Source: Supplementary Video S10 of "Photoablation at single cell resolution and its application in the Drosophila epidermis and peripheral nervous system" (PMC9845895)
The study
The authors describe a method that uses a near-infrared femtosecond pulsed laser to target chosen single cells in the epidermis and touch-sensing bristles of living Drosophila pupae, then film the targeted cell and its surroundings by confocal microscopy.

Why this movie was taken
It follows the tissue after one epidermal cell, in contact with the Socket cell of a tactile bristle, was targeted at 55 h after puparium formation (780 nm, 70% power, one iteration, circular region about 1.7 µm wide). Cell outlines are marked by E-Cad::GFP, a reporter of adherens junctions, shown here as dark signal on a light background. Single panel; the clock runs from 0 to 42 min, one frame every 2 min. The delay between the laser pulse and 0 min is not stated. Scale bar 5 µm. The yellow box is not explained in the paper; it probably marks the region of interest around the targeted cell.

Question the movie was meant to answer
What happens to the targeted cell, the cells around it and the neighbouring bristle in the time after ablation?

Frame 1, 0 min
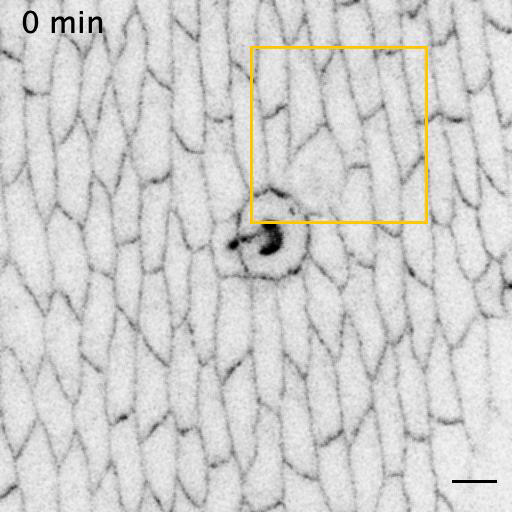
The pupal epidermis is a single sheet of polarised cells joined by adherens junctions, where E-Cadherin binds neighbours together and, through catenins, couples to their actomyosin, so pulling forces pass from cell to cell. Embedded in it is a tactile bristle organ: a Socket cell encircles the shaft cell, with a sheath cell and a mechanosensory neuron beneath. Here the epidermal cells are narrow and aligned along one axis, and the Socket cell forms a rounded outline with patches of strong E-Cad::GFP. The dense crescent inside it is probably the junction around the shaft base, and the strand leading to the edge may be where the Socket cell meets itself after wrapping the shaft.

Killing one cell touching the Socket cell asks whether the sheet can remove and replace it without tearing or disturbing the sense organ. The target is the broad cell abutting the Socket cell inside the box; a companion movie of the same bristle highlights it just before and 10 s after the pulse. There its borders are sharp, with its strongest E-Cad toward the Socket cell. By 0 min here that contact has nearly vanished and its other borders are weaker, while the junction between two untargeted neighbours keeps its strength. The damaged cell has thus already lost junctional E-Cad. It has also rounded up: the tips facing it stand about 6.4 µm apart instead of 5.1 µm, with little change in its area. The sheet stays continuous, with no gap or contracting ring.

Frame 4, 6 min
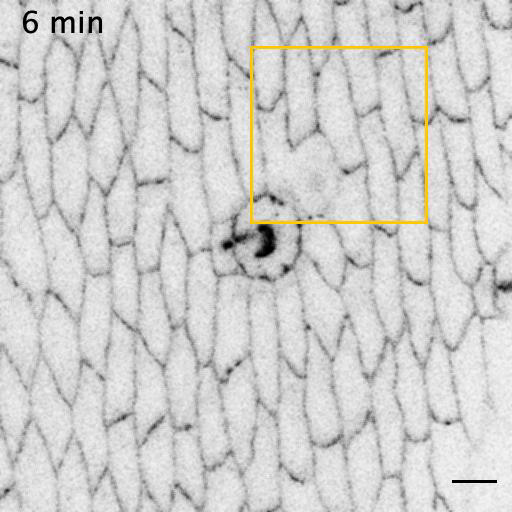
The targeted cell goes on losing its E-Cad junctions while it still holds its apical area. Its border with the flanking cell on one side of the Socket cell, faint at 0 min, can no longer be followed, so the two look like one unbordered area. Its edge beside the bristle is reduced to scattered E-Cad::GFP dots. Damage probably triggers E-Cad internalisation or cleavage, though the apical surface sinking out of focus could look similar. A diffuse haze sits in its middle; in the companion movie a spot appears at about the same place within 10 s of the pulse, so it more likely marks the laser damage itself than E-Cad collected from the junctions.

The neighbours have not started to close: the tips facing the cell stay about 6.2 µm apart against 6.4 µm at 0 min, and its area is unchanged at roughly 45 µm². Their step back came before 0 min, so whatever tension or pressure change the damage caused has already been absorbed.

The Socket cell is not static. Its outline widens by about a fifth at 2 min and is back by 4 min, and the junctions of surrounding cells shift outward and back with it. It could be a brief swelling of the bristle's apex, or a change in local height or focus. The dense inner crescent persists, so the bristle apparatus appears intact so far.

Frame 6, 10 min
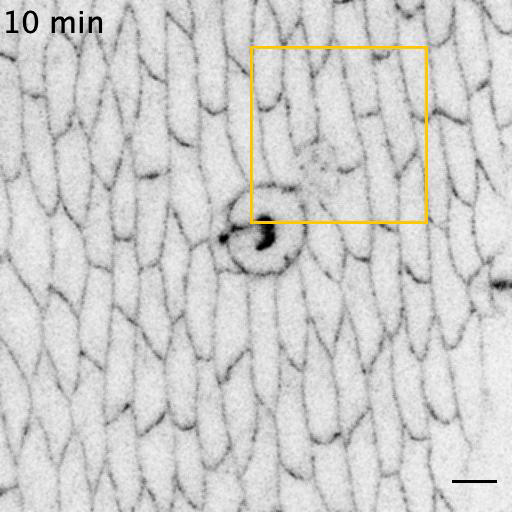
The targeted cell is giving up its apical area as its neighbours begin to close over it. The first move comes at its end far from the bristle: the narrow and broader cells draw together over its apex, so their meeting point advances about 1.8 µm toward the Socket cell between 6 and 10 min, most clearly from 8 min. The tips of these two cells, still about 6 µm apart at 8 min, stand about 4.8 µm apart by 10 min. Where the targeted cell was broad, only a smaller patch of haze and scattered E-Cad::GFP dots remains. The dots lie near the tips, not at the original laser spot, so they are probably fragments of the junctions being dismantled there, or debris from the collapsing apex. The tips have lost their crisp border, which fits.

The Socket cell becomes rounder and smoother, and its area is roughly a tenth larger than at 8 min. A larger swing occurred at 2 min, while the targeted cell still held its area, so this widening need not mean that the Socket cell is filling vacated space. The inner crescent stays intact.

No continuous E-Cad ring surrounds the patch, and the sheet shows no open gap. Whether the cell is being extruded basally or breaking up in place cannot be told from this view.

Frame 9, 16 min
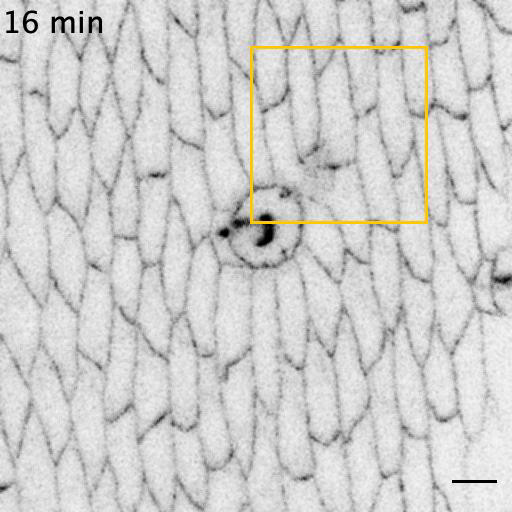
The tissue is closing over the targeted cell and rebuilding junctions at the edges of its shrinking remnant. The tips of the narrow and broader cells close from about 4.8 µm apart at 10 min to 3.4 µm at 12 min and 2.2 µm at 16 min, and the broader cell's outer side wall moves inward by over 1 µm from its starting place, so the space shrinks from the side as well as from its far end. The scattered E-Cad::GFP dots of 10–12 min merge into a smaller, smoother haze by 14 min and a faint smear by 16 min. The tips regain their crisp border as the broader cell's end junction lengthens toward the narrow cell. This probably reflects E-Cad engaging between surviving cells as the remnant leaves the apical plane, although remnant material could add to the signal. Beside the bristle, one flanking cell's border now slants from the Socket cell toward the haze, but none yet separates it from the cell on the other side. Closure therefore looks piecemeal, without a visible contracting ring.

The Socket cell peaks in size at 12 min and returns to a smaller outline by 14–16 min, narrowing on all sides, with the surrounding junctions moving in too. Two of its strong E-Cad patches, one near the repair and one on the side away from it, now sit slightly inside its border. Its inner crescent persists.

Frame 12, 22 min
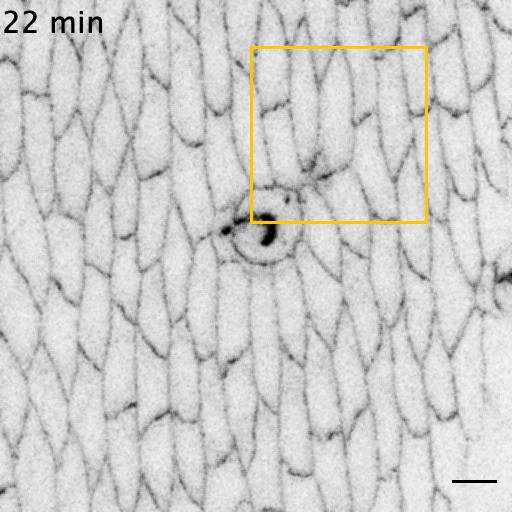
The tissue is closing most of the remaining gap, with surviving neighbours drawing together from all sides. By 18 min the narrow and broader cells' tips share a nearly continuous E-Cad::GFP border. By 22 min they have moved about 1–1.5 µm toward the Socket cell, and the broader cell's outer side wall has come about 2 µm inward from its starting place. From the bristle side, the flanking cell that touches the Socket cell pushes a wedge nearly 2 µm up toward the tips. A short, uneven E-Cad strand links the tips to the Socket cell's shoulder, so the two flanking cells, unseparated at 16 min, appear to have a border between them. The haze has dwindled to a trace, so the remnant has probably left the junctional plane, though its fate below is unseen. Neighbour crawling, local actomyosin pull, or both could drive this; strong E-Cad at the tips may be new junction or compacted remnant.

The Socket cell widens again at 18 min, by about a third, and returns by 20 min. The surrounding cells' junctions shift outward and back with it, up to about half a micron near its rim and less with distance, so the local sheet takes part. The two E-Cad patches come off its border as separate spots at 18 min. The one facing away from the repair fades by 22 min, while the other stays. The inner crescent persists.

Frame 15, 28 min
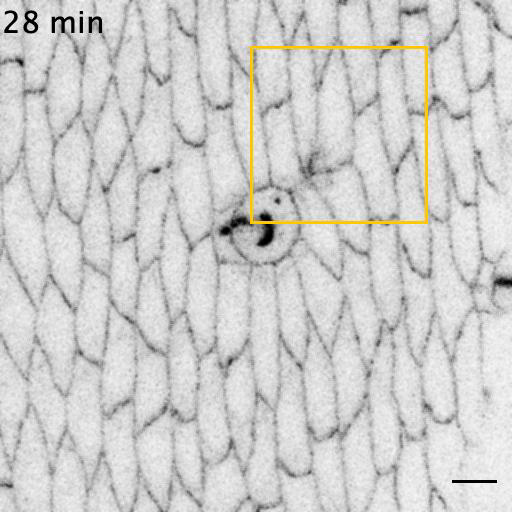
The surviving neighbours are consolidating the closure into a single meeting point. At 22 min the narrow cell's tip and the broader cell's end junction were still slightly offset. By 24–26 min they converge on one compact E-Cad::GFP vertex, and by 28 min the end junction has swung back to a shallower slope. The broader cell's outer side wall, drawn in about 2 µm by 22–24 min, relaxes outward by roughly half a micron. Rapid drawing-in has therefore given way to local rearrangement, probably as cortical tension rebalances across the new contacts.

The newest contact is still uneven: the link from this vertex to the Socket cell's shoulder is faint at 26 min, when the Socket cell is wide, and clearer again at 28 min, with residual haze beside it. Its visibility varies with local tissue movement or focus, so its strength is hard to judge.

The Socket cell now has a smoother, more continuous border facing the repair. The discrete E-Cad::GFP spot just inside it came from a strong patch on its own border, and a matching spot came off the far side, so it is more likely internalised Socket-cell junction than debris engulfed from the dead cell. The outline widens again at 26 min and returns by 28 min, another reversible change, and the inner crescent persists.

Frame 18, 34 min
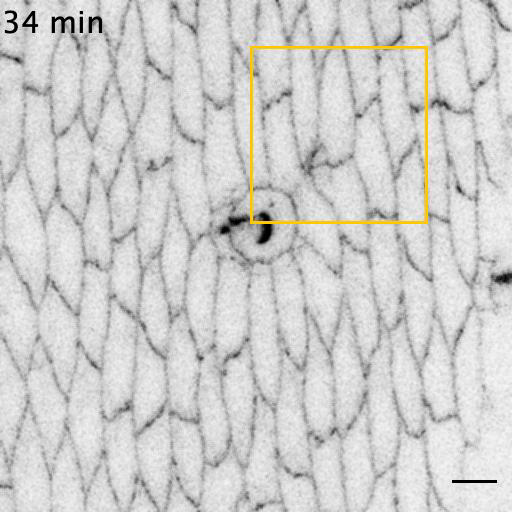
The closure is now being maintained and refined, with little further net movement of the neighbours. The E-Cad::GFP vertex holds nearly the same position through 34 min, and the smear above it resolves into a short oblique strand. The strand is continuous with the border between the narrow and broader cells, so it is probably the new stretch of contact these two made as they zipped together over the lost cell. The surviving cells are probably sorting E-Cad into defined contacts, although sharper focus could contribute. The broader cell's end junction now sags slightly, but other end junctions far from the wound are also wavy, so this is not evidence of a local tension change.

The contacts beside the bristle are in place but uneven. A border runs from the vertex between the cells that moved in on that side. The short link to the Socket cell's shoulder stands out as a thin line at 30 min and is fainter at 32–34 min, a fluctuation, not steady strengthening.

The E-Cad::GFP spot inside the Socket cell fades progressively. Degradation of an internalised fragment would fit, but so would its moving out of focus. The Socket cell widens again at 32 min and returns by 34 min, while its dense inner crescent persists, so the bristle apparatus still shows no visible disruption.

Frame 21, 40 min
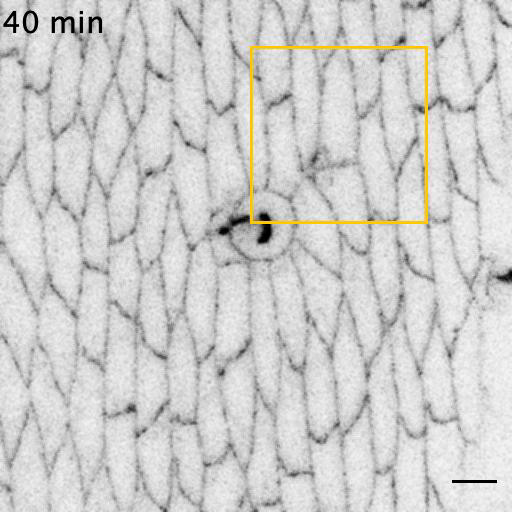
The surviving neighbours hold the repair without strengthening it in any clear, lasting way. The link from their meeting point to the Socket cell's shoulder, hard to see at 36–38 min, can be followed as a thin, nearly continuous E-Cad::GFP border at 40 min. It was at least as clear at 22 and 30 min, so this is a contact whose visibility comes and goes, probably with local tissue movement or focus, and not one being completed now. The oblique strand between the narrow and broader cells keeps its intensity. The broader cell's end junction loses its sag and is paler at 40 min, a change too brief to interpret.

The neighbours barely move, although the broader cell's outer side wall has relaxed further, to about 1.1 µm inward of its starting place. The tissue has therefore given back nearly half of its sideways draw while the seal held.

The spot inside the Socket cell is gone from 36 min onward, by degradation or by leaving the focal plane. The Socket cell widens at 38 min and returns by 40 min, again with the surrounding cells shifting out and back. Its crescent and strand persist, so the bristle's apical junctions look intact, though shaft and neuron function are not tested here.

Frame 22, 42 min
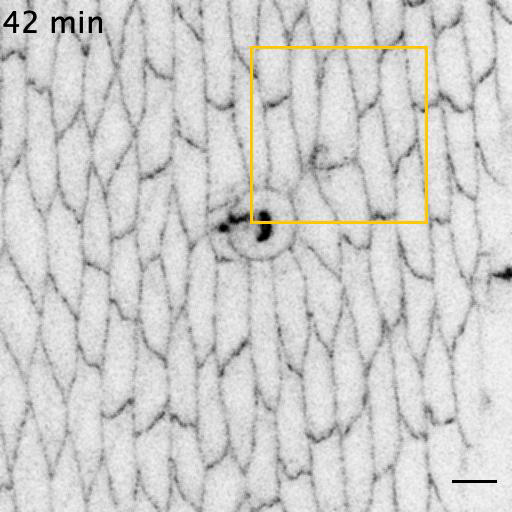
The surviving neighbours hold the repaired sheet closed, with no real movement over these last two minutes. The oblique E-Cad::GFP strand and the broader cell's end junction join in a continuous hook, and the end junction regains intensity and sags again; distant end junctions also change shape, so ordinary junction fluctuation or focus fits. The link to the Socket cell's shoulder can still be traced but is faint and diffuse, so that contact is probably present but not yet shown to be mature.

By 42 min, the targeted cell has lost its apical place and its neighbours have sealed the space. Closure began at about 8 min, the tips joined at 18 min and the inward movement was over by about 24 min, without a visible hole or contracting ring. All five neighbouring epidermal cells now share the former area, each taking very roughly a seventh to a quarter of it; the Socket cell takes essentially none. Whether the targeted cell was extruded basally, fragmented or engulfed remains unseen. The Socket cell keeps its closed outline and dense inner crescent. Between its swings the outline has become rounder and some 15–20% smaller than in the first minutes, which could be normal maturation, a response to the ablation or a slow focal change. Losing one adjoining cell did not visibly disrupt the bristle's apical junctions.

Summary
The pupal epidermis is a continuous sheet whose adherens junctions transmit force between cells, so it must remove a dying cell without breaking that coupling. A companion movie of the same bristle shows the target, a broad cell touching the Socket cell, with sharp borders just before and 10 s after the pulse. By 0 min here its E-Cad::GFP contact with the Socket cell has nearly gone and it has broadened, without gaining much area. It holds that area to about 6 min while its borders keep fading. Closure starts at about 8 min: the narrow and broader cells zip together over its far end, and the gap between their tips falls from 6 µm at 8 min to 2.2 µm at 16 min, joining at 18 min. A side wall is drawn in by about 2 µm and a flanking cell wedges up beside the bristle, until all meet at a compact vertex by 24–26 min. No hole or contracting ring is visible, so crawling, local actomyosin pull, or both may drive closure. From 28 to 42 min the seal holds while the side wall relaxes by nearly half. The Socket cell stays closed and keeps its dense inner crescent throughout.

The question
The movie answers this mostly for the junctions. The targeted cell loses its E-Cad, then its apical place (0, 6 and 10 min). Its five epidermal neighbours share the space and make new contacts with each other (10, 16, 18 and 24 min), which hold to 42 min; the link to the Socket cell's shoulder, present from about 22 min, varies in clarity without steadily strengthening. The bristle's apical junctions survive: crescent, strand and closed outline persist in every frame, though the Socket outline ends paler, rounder and 15–20% smaller. The target's fate below the junctions, whether extrusion, fragmentation or engulfment, remains unseen, as does the function of shaft and neuron. One epidermal cell beside each bristle is normally co-opted as the F-Cell needed for touch (PMC10104782); nothing here shows whether the target was that cell.

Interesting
First, the Socket cell widens reversibly at about 2, 10–12, 18, 26, 32 and 38 min, by about a tenth to two fifths in area. Surrounding cells' junctions move out and back in step, fading over several microns, so the local sheet takes part. Slow contractile pulsing is plausible, but a change in local height or focus over a tapered bristle could do the same; it began before closure and so does not reflect filling of the gap. Full-depth stacks with a myosin reporter, in ablated and untouched bristles, would separate them.

Second, across the sheet the short end junctions carry stronger E-Cad::GFP than the long side junctions, and repeatedly change curvature, even far from the wound. E-Cad may be planar polarised and end junctions under low tension. The pattern is clear, the cause uncertain; membrane tilt could contribute. Quantifying E-Cad against a membrane marker and cutting single junctions would test it.

Third, a hooked E-Cad strand remains at the closure site at 42 min. It is continuous with the border between the narrow and broader cells, so most of it is probably the new contact they made by zipping together; trapped remnant of the dead cell could add to it. Labelling the target's E-Cad separately, by photoconversion or in mosaic clones, would show whose protein it is.

